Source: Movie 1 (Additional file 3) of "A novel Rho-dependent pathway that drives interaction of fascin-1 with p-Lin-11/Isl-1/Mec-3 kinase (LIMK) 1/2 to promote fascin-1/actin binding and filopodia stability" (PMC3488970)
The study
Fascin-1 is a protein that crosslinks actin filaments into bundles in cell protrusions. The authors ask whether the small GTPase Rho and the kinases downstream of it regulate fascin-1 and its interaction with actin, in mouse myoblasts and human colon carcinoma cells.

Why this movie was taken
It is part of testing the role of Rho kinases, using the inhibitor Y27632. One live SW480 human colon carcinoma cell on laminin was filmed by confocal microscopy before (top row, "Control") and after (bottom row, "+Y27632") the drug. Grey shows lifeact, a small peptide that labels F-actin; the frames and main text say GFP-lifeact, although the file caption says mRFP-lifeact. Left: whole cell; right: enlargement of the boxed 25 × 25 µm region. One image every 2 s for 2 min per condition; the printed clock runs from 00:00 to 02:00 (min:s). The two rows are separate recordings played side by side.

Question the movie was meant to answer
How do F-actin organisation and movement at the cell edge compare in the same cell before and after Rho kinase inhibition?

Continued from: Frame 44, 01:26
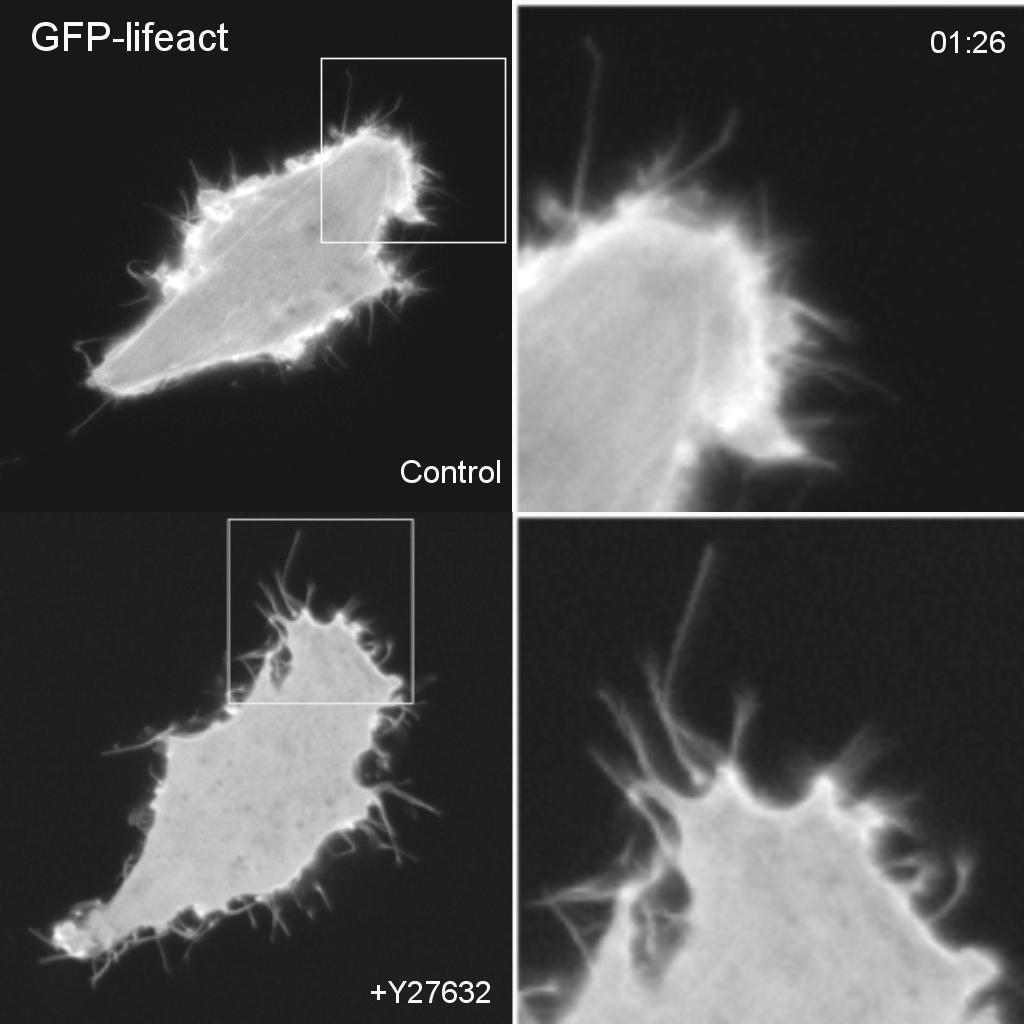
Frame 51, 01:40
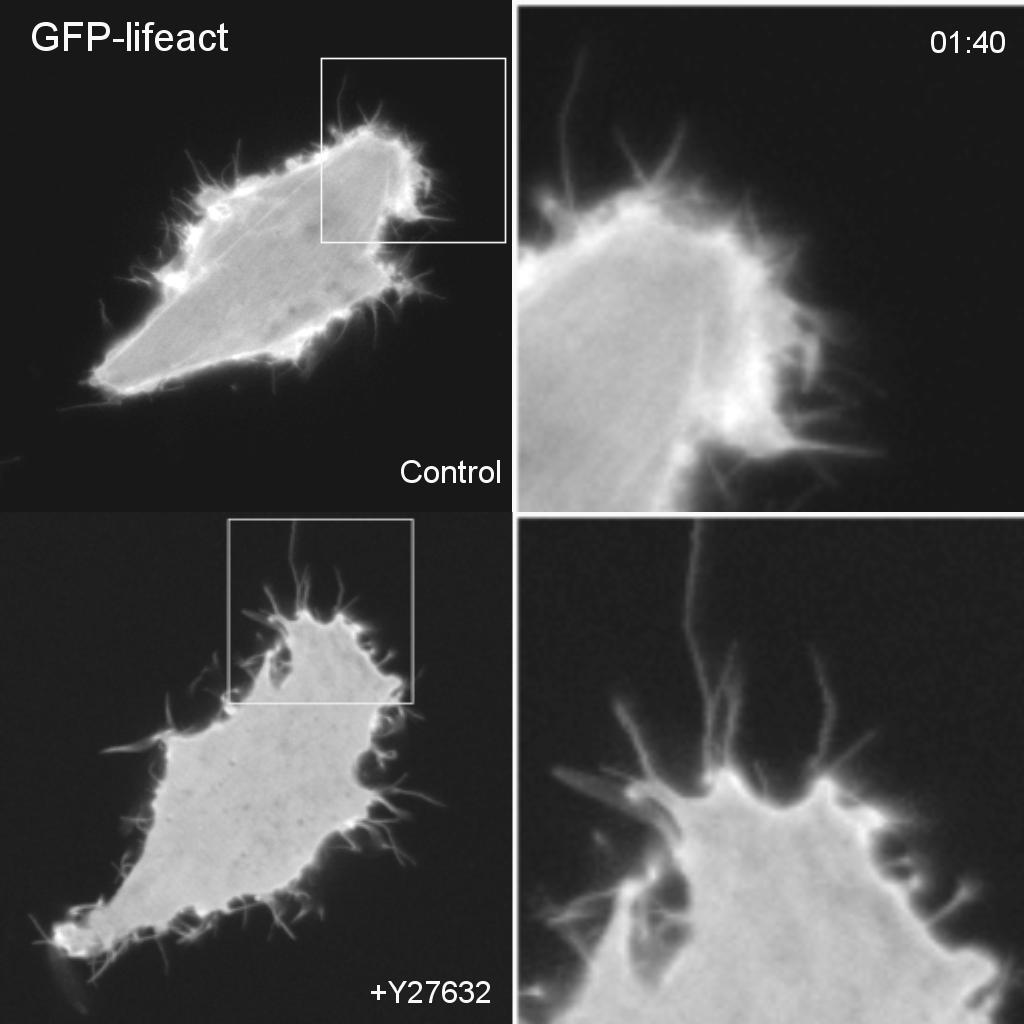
With ROCK inhibited, the long tip filopodium straightens from its lower shaft upward: its sharp bend opens to a shallow kink between 01:32 and 01:36 as the shaft swings upright over a nearly fixed base. Its tip leaves the field, but the visible path along the shaft remains about 12 µm, so unbending may explain much of the advance; tip assembly is neither required nor excluded. Elastic recoil of bundled actin, or release from a neighbour, could be responsible.

At the adjacent corner, a filopodium is visible at 01:34, reduced to haze at 01:36–01:38, and back as a kinked shaft about 6.5 µm long by 01:40. Return in the same place within seconds is far too fast for disassembly and regrowth, so it probably tilted out of and back into focus. On the flank, the remaining large curl is lost, further weakening stable pinning.

Before the drug, a V of two filopodia forms at the boxed end, a curled bundle appears nearby, and the tail filopodium swings sideways. The tail's retraction slows, leaving a narrow, pointed end, while the treated scalloped margin and tail hold. Bending and pivoting still do not separate the two conditions.

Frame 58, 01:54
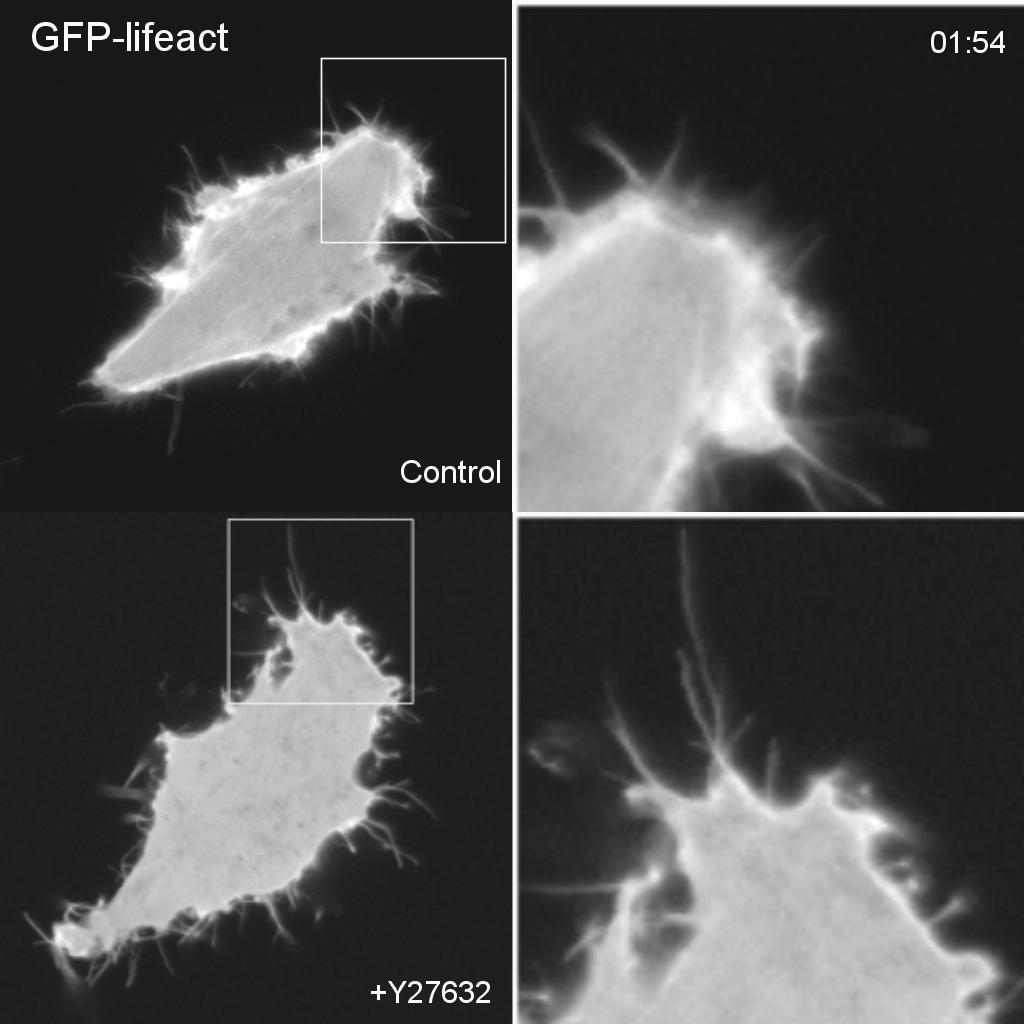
With ROCK inhibited, bundle motion rather than actin turnover again accounts for most of the change. The long tip filopodium finishes straightening, its kink opening by 01:48 as its tip returns to the enlarged region. It measures about 11 µm at 01:54, so it shows no net elongation since 01:40; this weakens the tip-assembly reading of its earlier advance. A shorter neighbour draws alongside and then lies on its other side, so the two probably crossed without a lasting bond.

At the adjacent corner, the kinked filopodium tilts outward and blurs, and is lost by 01:54, probably leaving focus as quickly as it entered. On the opposite side of the tip, beyond the margin, a curl with no visible base forms an arch by 01:52 and then fades, as expected of a filopodium bending through the plane.

Before the drug, a long filopodium at the boxed end swings toward the tail, and another, about 9 µm long, sharpens from a faint haze near the tail within seconds. Long, mobile filopodia thus occur in both conditions. The control tail has almost stopped drawing in, and short filopodia now fringe its underside. The lasting contrast is the control's thick rim and cables against the treated cell's thin, scalloped edge.

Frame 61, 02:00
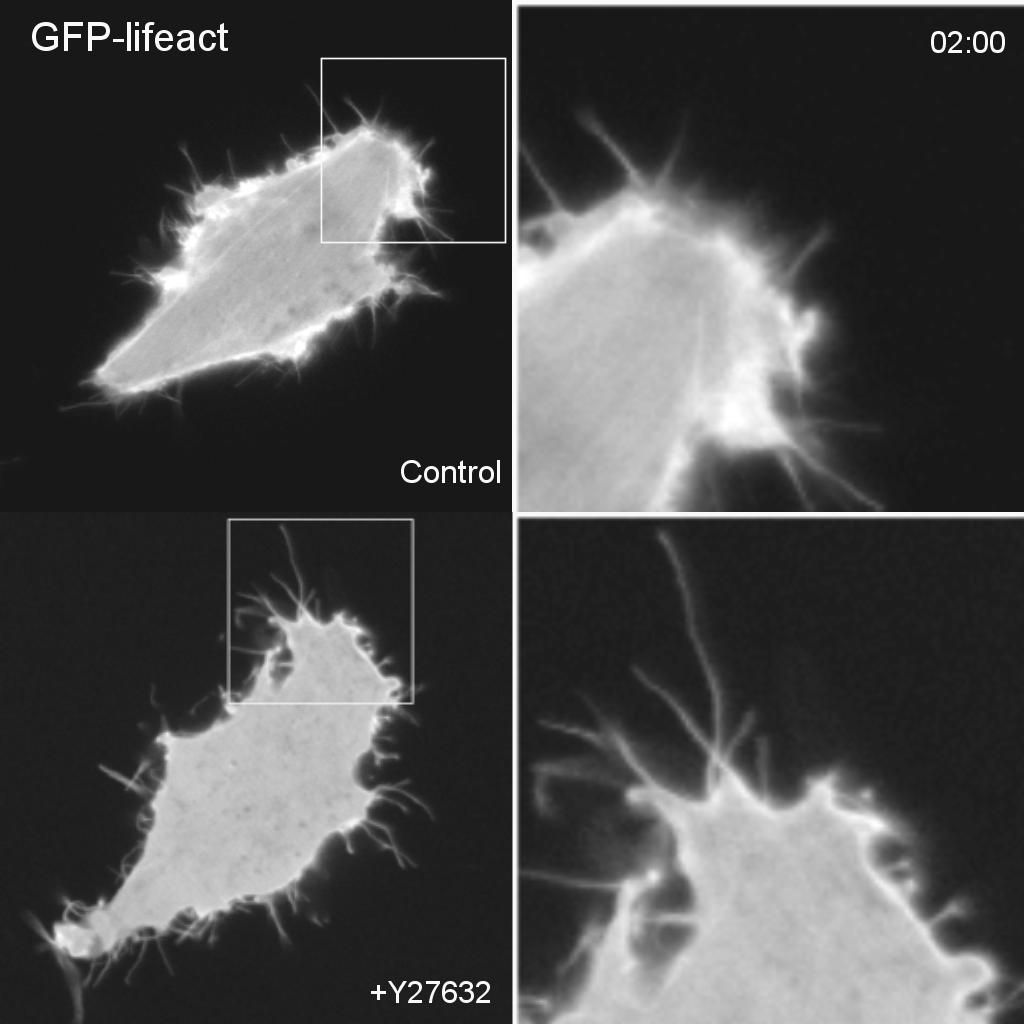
With ROCK inhibited, filopodia at the tip corner bend back into the focal plane. Two blurred patches with no visible base at 01:56 resolve by 01:58 into connected filopodia, one still hooked at its end. This is the clearest support yet that the isolated streaks and curls were parts of existing filopodia, not fragments or new growth. The shorter neighbour of the long filopodium swings over 2 µm away from it, confirming that they had no lasting bond, while the long shaft bows without obvious elongation.

Before the drug, a blurred streak at the boxed end likewise sharpens into a thin filopodium, while the long filopodium near the tail vanishes within seconds, probably by leaving focus.

Over two minutes, fast filopodial bending and pivoting need neither full ROCK activity nor margin advance. ROCK probably maintains the body cables and thick, F-actin-rich rim, which the treated cell lacks, and perhaps drives the retraction that narrowed the control tail while the treated tail kept its area. The abundant filopodia after the drug suggest bundling persists, but lifeact cannot show whether fascin's interaction with actin changed.

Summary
The SW480 cell combines cortical and cable F-actin with filopodia supported by actin bundles. From other work, ROCK activates myosin II and, through LIM kinase, protects filaments from cofilin. Before Y27632, fine cables run along the cell and a thick, F-actin-rich rim bears filopodia from 00:00 to 02:00. This control cell also remodels its margin: the narrow tail draws in, losing about a third of its end area, mostly between 00:44 and 01:26, and the notch at the boxed end forms a spike at 00:58 and then an angular corner. With ROCK inhibited, the cables are not evident, the body looks nearly uniform, a thinner rim forms concave arcs between pointed corners throughout, and the tail keeps its area. Filopodia bend and pivot around nearly fixed bases in both recordings. In the treated cell, a shaft bows at 00:36, flank filopodia curl at 00:58, and a filopodium of about 11–12 µm stands almost upright at 01:40, then leans and bows by 02:00 without clear net growth after 01:40. Appearances within a few seconds, as in the control before 01:26 and the treated corner at 01:34–01:40, are too fast for polymerisation and probably reflect movement into focus. The bundles therefore mostly move rather than rebuild.

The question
The movie answers this partly. F-actin organisation differs clearly: the control keeps its cables and thick rim, while the treated cell lacks evident cables and has a thin, scalloped edge, as shown at 00:00, 00:58 and 02:00. Filopodia are more abundant after the drug, with roughly twice the visible length per micrometre of margin, although the control's broad rim may hide short ones. The longest are no longer than those of the control tail (00:00), and kinked or curled ones occur in both. Filopodial movement is fast in both, and the change between frames near the margin is similar, so no difference in speed or stiffness is established. Slow margin movement does differ, with tail retraction only before the drug. With one cell, separate recordings and no vehicle control or washout, the association with ROCK inhibition is suggestive. A companion recording of another Y27632-treated SW480 cell shows similar arcs and kinked filopodia, with GFP-fascin-1 along them; that shows fascin in these bundles but not its binding to actin, which this movie does not show either.

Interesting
First, the control tail retracts while the treated tail does not. RhoA–ROCK signalling is thought to drive rear retraction in migrating cells (PMC7380942), so lost contractility could explain the difference, but the treated tail may have been in a resting phase. Longer filming of many cells with a myosin II reporter, and drug washout, could test it.

Second, the treated cell's concave arc between two filopodia-bearing corners persists from 00:00 to 02:00. Adhesions may pin the corners while membrane or residual cortical tension shapes the arc. The persistence is clear; the mechanism is a guess. Paxillin imaging and laser cutting of the arc could test it.

Third, the treated flank beside the tip carries long filopodia at 00:36, curled ones at 00:58, and mostly short stubs by 01:40–02:00, while the tip keeps a long one. Local retraction through buckling is possible, but loss of focus is equally plausible. Fast volumetric imaging with a membrane marker could separate these, and myosin inhibition could test the force.

Fourth, thin strands bridge the outer end of the gap beside the treated tip from 00:36 to 01:26, but by 01:54 that end is open, while a strand across the inner gap remains. Bridging filopodia or retraction fibres may have detached. I have low to moderate confidence, which combined membrane, adhesion and lifeact volumes could improve.

